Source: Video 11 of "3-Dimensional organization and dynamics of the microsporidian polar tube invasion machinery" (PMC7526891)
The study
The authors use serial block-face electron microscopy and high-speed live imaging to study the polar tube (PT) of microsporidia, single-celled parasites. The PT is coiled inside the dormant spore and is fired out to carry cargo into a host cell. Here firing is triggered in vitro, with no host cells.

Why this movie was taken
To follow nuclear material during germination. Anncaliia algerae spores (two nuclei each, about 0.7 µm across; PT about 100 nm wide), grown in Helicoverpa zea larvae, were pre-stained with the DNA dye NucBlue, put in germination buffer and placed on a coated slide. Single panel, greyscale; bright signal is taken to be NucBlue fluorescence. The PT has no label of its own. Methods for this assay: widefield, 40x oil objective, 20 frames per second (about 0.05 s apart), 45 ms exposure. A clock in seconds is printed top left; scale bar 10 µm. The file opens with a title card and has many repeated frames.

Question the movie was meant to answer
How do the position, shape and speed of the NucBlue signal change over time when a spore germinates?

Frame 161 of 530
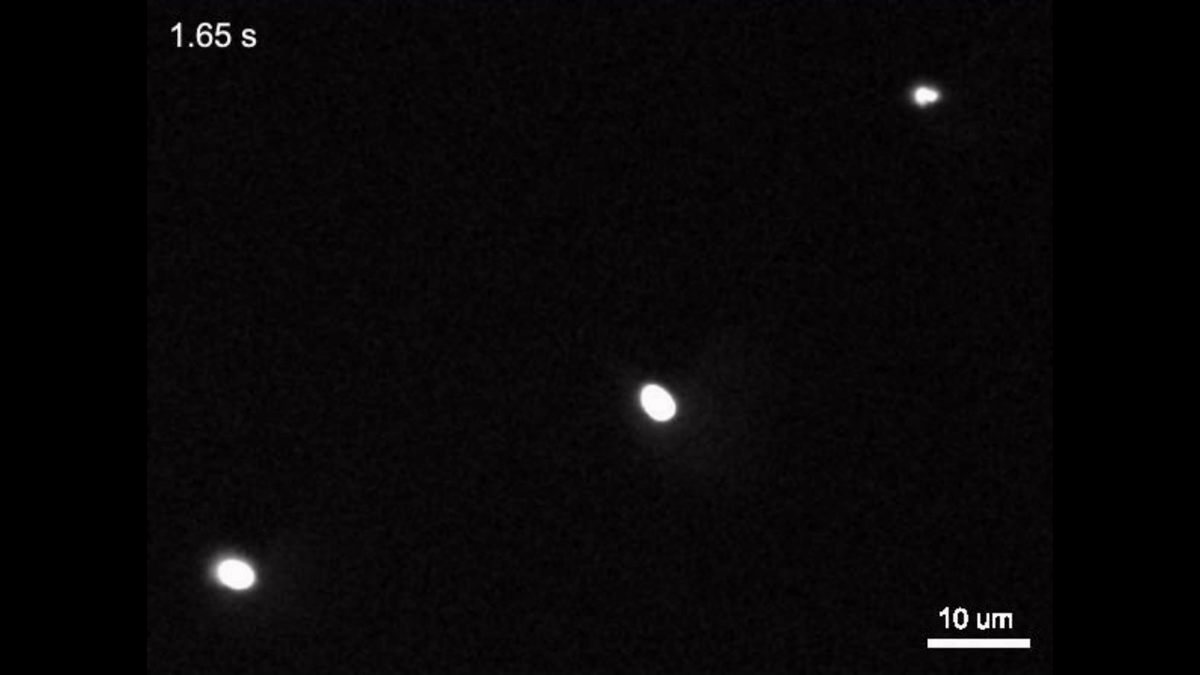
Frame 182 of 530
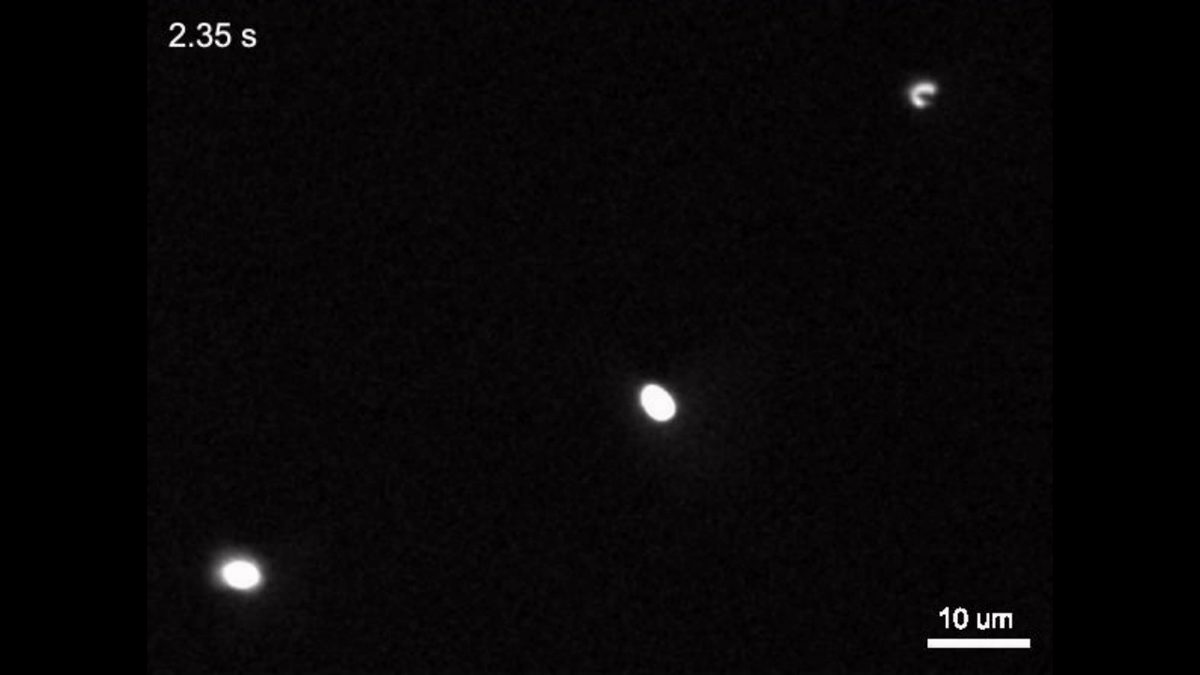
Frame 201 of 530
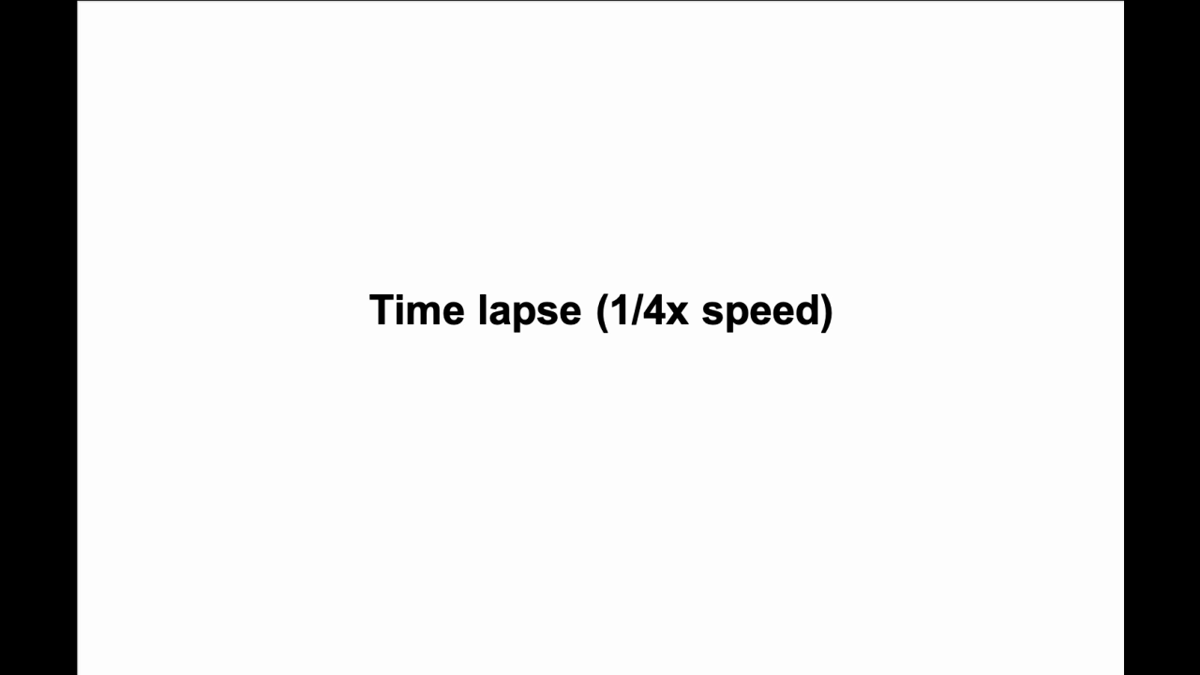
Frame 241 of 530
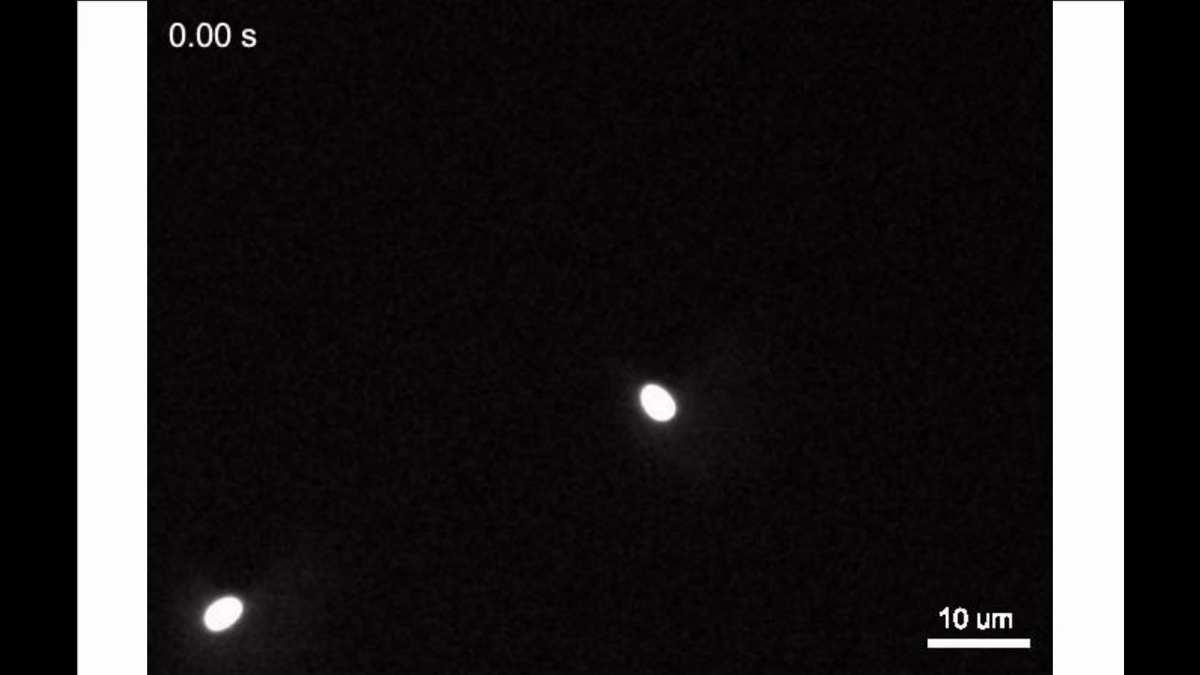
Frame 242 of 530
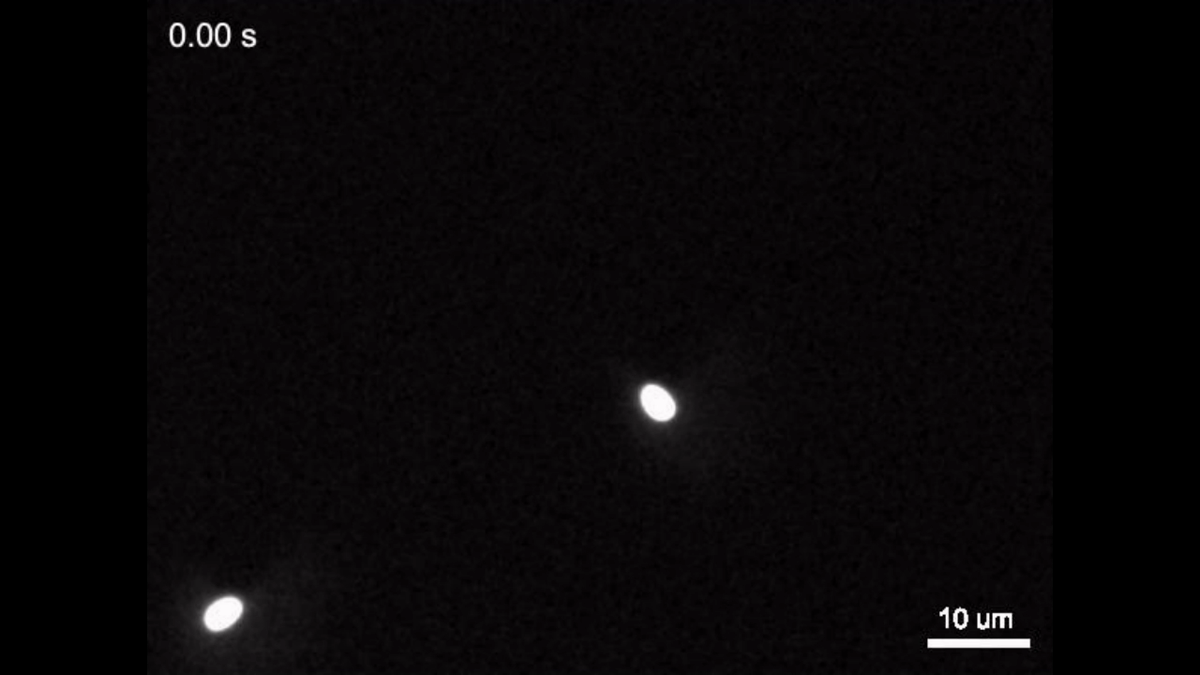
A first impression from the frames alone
Both braking and release begin at the leading end of the DNA, pointing to distal control of the cargo. Seen: from 0.40 to 0.55 s the front slows before the rear and the thread shortens from nearly 40 to about 23 µm, only partly through less blur. At the end of the stall the notes record the front surging round a hook at 1.50 s while the rear has barely moved, and the rear following by 1.55 s. Inference: a general fall and recovery of driving pressure in a stiff tube would be expected to affect both ends nearly together, whereas a resistance at or near the tip that appears and then gives way would act on the front first. This favours a closed or slowly everting tip acting as a gate. Elastic chromatin or a compliant tube could imitate part of this order.

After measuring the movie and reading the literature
Front-first DNA release is mostly motion blur
In the one firing spore measured, the DNA thread seems to brake and restart front-first, but the restart is what a 45 ms exposure makes of a thread moving as one piece; a real shortening remains while it brakes, and it does not show that the tube tip acts as a gate.

Untested first: the tube tip is unlabelled, the spore is saturated, and only one event could be measured, so no cause of the pause or release is established here.

When an Anncaliia algerae spore fires, its two nuclei are drawn into a thread, race along the polar tube, stall, and are expelled. The first reader saw the front brake first and restart first, and inferred control at the tip.

The raw reading is right. From 0.40 s the front steps fall 16.1, 6.8, 5.1, 1.8 um while the rear steps are 16.7, 13.3, 10.7, 5.5. At 1.50 s the front gains 12.9 um and the rear 1.9. Frame repeats, clock and conserved signal are sound.

But the exposure lasts 45 of every 50 ms. The visible front is where the thread was when the shutter closed, the visible rear where it was when it opened. A synthetic rigid rod brakes and restarts "front-first". For the release this is sufficient: rigid motion fits best, and on synthetic data the fit chose the true model in 35-40 of 40 trials. Against this, a mild front lead is only slightly worse once the exit spot is left out.

For braking, blur is not enough. Fits need a thread 1.85 times its stall length at 0.40 s, falling to 1.0 by 0.70 s; the same fit returns 1.0-1.1 for a synthetic rigid rod and recovers a known shortening. A cruder end-pairing gives less shortening, so the size is less sure than its existence. One more spore, S11B Fig, looks alike by eye. A shortening thread must have a slower front, wherever the brake acts. Recoil as flow dies, a wider distal bore or closer packing would all do; no re-stretch is seen at release, which speaks against simple speed-dependent stretch.

Average timings put braking near the end of tube extension, and another spore's tube waits extended and hooked before cargo appears. That is inference across spores. In a filled, incompressible column, opening the tip and pushing from the spore both start the whole thread together, so this order cannot choose between them.

The paper plots this event in Fig 5D and reports the pause in seven of seven movies. A later paper proposes spore wall buckling or bubbles; here spore movement mostly follows ejection. A review already lists delayed opening of a closed tip.

Verdict: the order is seen but largely a shutter effect; tip control is neither shown, excluded nor new. What is left is a blur-corrected shortening in one event.

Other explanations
Closed or slowly opening tip (the reader's idea): about 20-25% as cause of the pause; neither shown nor excluded. For: proposed in print. Against as evidence: in an incompressible column, opening the tip and pushing from the spore both start the thread together.

Spore-side drive (wall buckling or bubbles, PMC10942582): about 40% for the release. For: 21 of 22 buckled spores had no nuclei and 50 of 50 incompletely germinated spores were unbuckled. Against here: the spore image is steady to 1.50 s (steps of about 0.4 px or less late in the stall), moves about 3 px at 1.55 s, 10 px at 1.60 s and 24 px at 1.65 s, mostly AFTER ejection. Buckling without movement would be hidden by saturation.

Wider distal bore or closer packing: could shorten an incompressible thread 1.8x if the bore widened about 1.35x; about 25% for the shortening, and it would also explain no re-stretch at release.

Tube waviness: tubes are wavy and straighten as cargo emerges; the thread was traced along visible waves, but unresolved coiling could account for some of the shortening (about 10%).

Out-of-plane tilt: below 5%; 27 um shown as 16 um needs about 20 um of depth while the thread stays sharp.

Threshold artefact, bleaching, splicing, repeats: tested by profile fits and signal conservation, not enough.

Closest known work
NEAREST: PMC10381864 (review, passages opened). It says nuclei pause about three-quarters of the way and names two hypotheses: delayed opening of a closed distal end, or falling then recovering drive. Same: the reader's gate and its rival. Differs: no front/rear kinetics.
PMC10942582 (passages opened): re-uses the source kymograph data, two-stage translocation, second stage by buckling or bubbles. Same event class; spore-side cause; no thread-end analysis in passages read.
PMC7526891 (source, opened): pause and deformation.
PMC10865828 (passages opened): deformed nuclei in N. bombycis tubes, stained after germination; no dynamics.
PMC10931468 (passages opened): V. necatrix firing and tomography; no thread-end timing in passages read.
PMC10229552 (search abstract only): A. algerae PTP3 absent from the tube's end part; no gate test.
Left as new: only the blur-corrected shortening of the thread while braking, in 1 event.

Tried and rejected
Pairing the front at shutter close with the rear at the next shutter open gave 19-22 um falling to 17 um, i.e. much less shortening than the fits. A fixed threshold clips dim blurred ends and hides stretch, so I use whole-profile fits; this disagreement is noted against the size of the 1.8x figure. The first joint rigid fit missed the 0.45 s profile (poor optimum) and is not used; the joint stretch fit has residuals near noise. Sought a tube trace on the hook path before release: none at 0.75-1.45 s, while the same measure sees the thread at 1.50 and 1.55 s, so the tip's position before release is unknown. Sought spore movement before release: none, but the spore is saturated. A check release rms (30, 33, 49, 77) agrees with a check.

